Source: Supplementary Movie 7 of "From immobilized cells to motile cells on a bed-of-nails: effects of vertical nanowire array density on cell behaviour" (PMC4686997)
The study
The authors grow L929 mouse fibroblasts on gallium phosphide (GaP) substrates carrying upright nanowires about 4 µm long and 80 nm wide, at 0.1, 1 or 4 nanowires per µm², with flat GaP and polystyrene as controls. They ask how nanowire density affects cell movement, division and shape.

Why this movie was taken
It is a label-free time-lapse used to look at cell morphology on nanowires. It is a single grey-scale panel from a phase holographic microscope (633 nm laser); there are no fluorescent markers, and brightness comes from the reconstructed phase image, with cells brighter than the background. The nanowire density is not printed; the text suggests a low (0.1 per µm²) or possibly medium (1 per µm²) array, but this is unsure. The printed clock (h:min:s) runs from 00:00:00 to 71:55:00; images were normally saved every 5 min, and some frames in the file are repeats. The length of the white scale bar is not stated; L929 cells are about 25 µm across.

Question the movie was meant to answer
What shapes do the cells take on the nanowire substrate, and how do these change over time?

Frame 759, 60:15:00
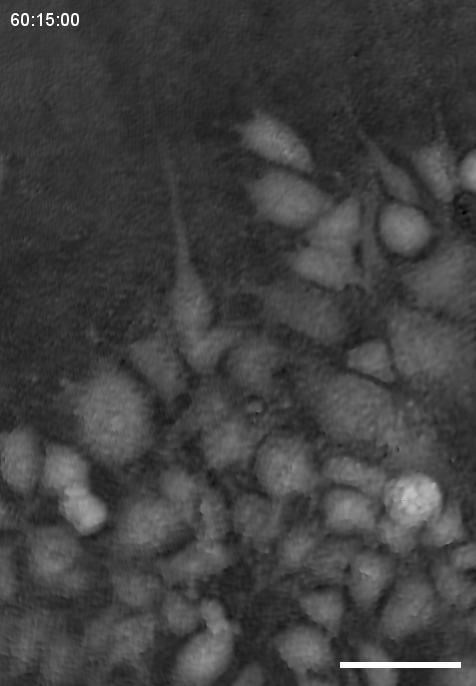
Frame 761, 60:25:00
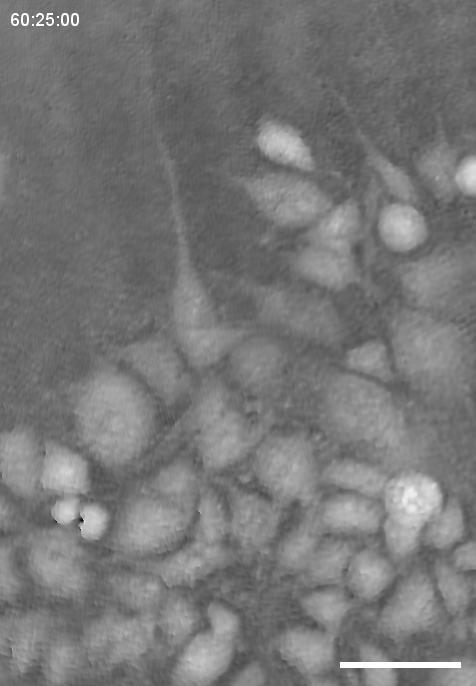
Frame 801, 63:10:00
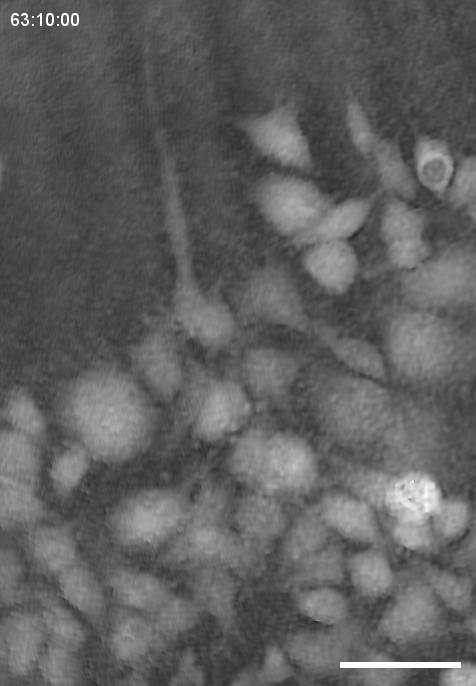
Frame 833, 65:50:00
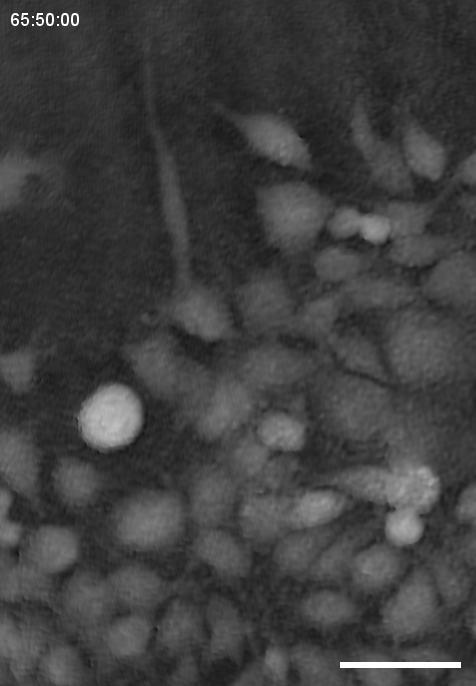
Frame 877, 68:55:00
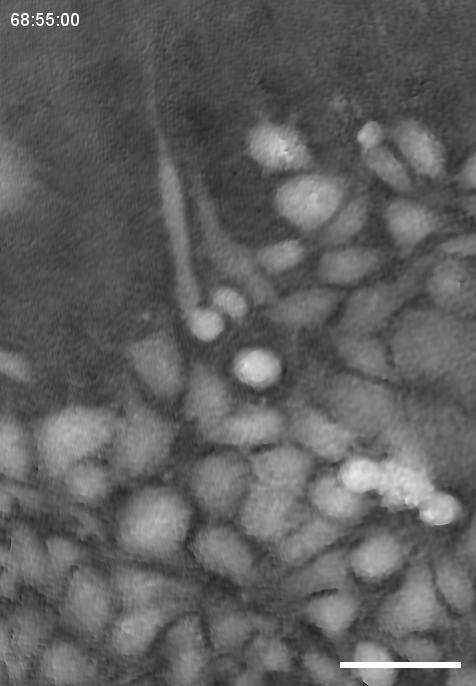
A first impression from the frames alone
A dark-centred ring swells until it nearly fills a cell, opens, and disappears. Seen: the ring appears by 62:30, is clear at 63:10 and 63:50, fills most of the cell by 64:40, opens at 64:50 and is gone by 65:10; the cell then looks like a normal spindle. Established: low phase in the centre can mean dilute fluid, and macropinosome fusion can make giant vacuoles. Inference: a vacuole that inflates over about two hours and discharges within minutes, perhaps a volume-regulation event, and compatible with survival. Medium trapped between cell and wires, or phase wrapping in a tall cell, could mimic it.

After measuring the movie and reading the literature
A cell inflates, then empties, a giant bubble
One mouse fibroblast on a sparse nanowire bed grew a round, fluid-like cavity over about two hours, lost it within about half an hour, and was still whole when the movie ended almost seven hours later.

First, the limits: this is one event in one cell, and no test available here can show where the fluid came from or went. There is no tracer, membrane dye, depth section or raw hologram, and the attempt to test conservation of cell signal failed because display scaling changes and outlines leak.

The ring itself is real. In a cell at the right of the uppermost group there is no cavity at 62:10, a small dark hole near its lower edge at 62:20, and a round dark area with a closed bright rim at 63:00. It stays about 18-25 pixels wide until 64:00, then swells to 34 pixels at 64:40, when it covers about 40% of the cell's footprint. At 64:50 the rim thins on one side, at 65:00 a small off-centre hole remains, and at 65:10 it is gone. The cell is whole to the end of the movie almost seven hours later. Two details of the first reading change: growth is a plateau followed by late swelling, and loss takes 20-30 minutes rather than a few.

An optical fault is unlikely. Genuine phase wraps in this movie jump by about 100 grey levels in one pixel; the cavity border changes by about half that over six or seven pixels. Brighter cells in the same frames are not wrapped and neighbours show no rings. From 62:30 the cavity's signal lies between background and cytoplasm, as dilute fluid with cytoplasm above or below would give. At 62:20, however, it is close to background, which also fits a pocket or gap at the cell edge.

A second cell shows a small hole from 67:05 to 68:15, but its signal is at or near background, so it is not counted as a repeat. No case was seen in five other movies, which are short, early, overdrawn or noisy. Whether nanowires matter is untested.

The best reading is a transient giant vacuole or a deep fluid pocket in one cell. Macropinosome fusion, discharge and volume regulation remain guesses.

The paper's text and Figures 4 to 9 do not report it. Reversible giant vacuoles with survival are known in detached epithelial cells, rapidly collapsing ones in endothelium under pressure, vacuolisation in fixed fibroblasts on nanowires, and spontaneous or transient vacuoles in review. What is left is one live, drug-free time course in an adherent fibroblast: a tidy example of a known kind of event, not a new process.

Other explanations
1) Medium pocket under the cell between wires, or a basal invagination (inverse bleb), about 22%. For: cells sit pinned among wires and the hole starts near the edge at near-background signal. Against: smooth round shape and bright rim. Projected phase cannot separate it from a closed vacuole.
2) Through-cell hole or gap enclosed by lamella, about 10%. For: near-background signal at 62:20; the second, small hole looks like this. Against: lumen 0.28-0.65 from 62:30 to 64:40.
3) Phase wrapping or unwrapping error, about 3%. Against: real wraps here are straight-edged or striped jumps of about 90-110 grey levels in one pixel (frames 57, 365), whereas the lumen border changes about 50-60 levels over 6-7 px; brighter rounded cells in the same frames are not wrapped. The raw hologram was not available.
4) Focus or diffraction ring, about 2%. Against: no ring in neighbouring cells in the same frames.
5) Dying-cell vacuolation, about 2%. Against: whole cell for almost 7 h after.
6) Cell-in-cell engulfment, about 3%. The cavity is dimmer than cytoplasm and no inner cell is seen.
A nanowire cause is a separate claim and cannot be tested: no late, flat-substrate movie exists among those opened.

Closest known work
Nearest by phenomenon: PMC11542918 (opened, passages): one giant vacuole by a macropinocytosis-like process in detached MCF-10A cells with disrupted actin; reversible, with survival. Same: single giant vacuole, reversal, survival. Differs: drug, suspension, epithelial cells; it breaks into smaller vacuoles; adherent cells did not form it.
Nearest by setting: PMC3541134 (opened, passages): 3T3 fibroblasts on silicon nanograss, 'increased vacuolisation' in 3 of 10 cells with heavy wire uptake. Differs: fixed cells, no dynamics, broken wires; some vacuoles were also seen on flat glass.
PMC9944300 (opened, passages): giant vacuoles as inverse blebs in Schlemm's canal endothelium, lifetime tens of minutes, collapse in minutes. Differs: needs a pressure drop.
PMC5342458 (opened, passages): review; giant vacuoles in cultured animal cells can arise spontaneously and can be transient.
PMC6023832 (abstract only): acinar-cell vacuoles can exocytose or rupture.
PMC4282547 (companion paper, keyword search, no vacuole match).
Left as new: only one live, drug-free time course in one adherent fibroblast.

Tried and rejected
Three automatic ring detectors ranked annotation lines, round mitotic cells, wraps and gaps between cells above the known ring (best rank about 230 of 892), so their silence counts for nothing. A first ray outline fragmented; a closed-path outline replaced it but still undersizes low-contrast frames such as 809. Signal conservation was attempted and is untestable. Visual montages covered the main movie at about 45 min spacing in the second half and about 60 min in the first, and five other movies. They found only the small hole, first offered as a repeat and now withdrawn because its signal is near background; such spacing could miss short or small cavities. Searches: checks.

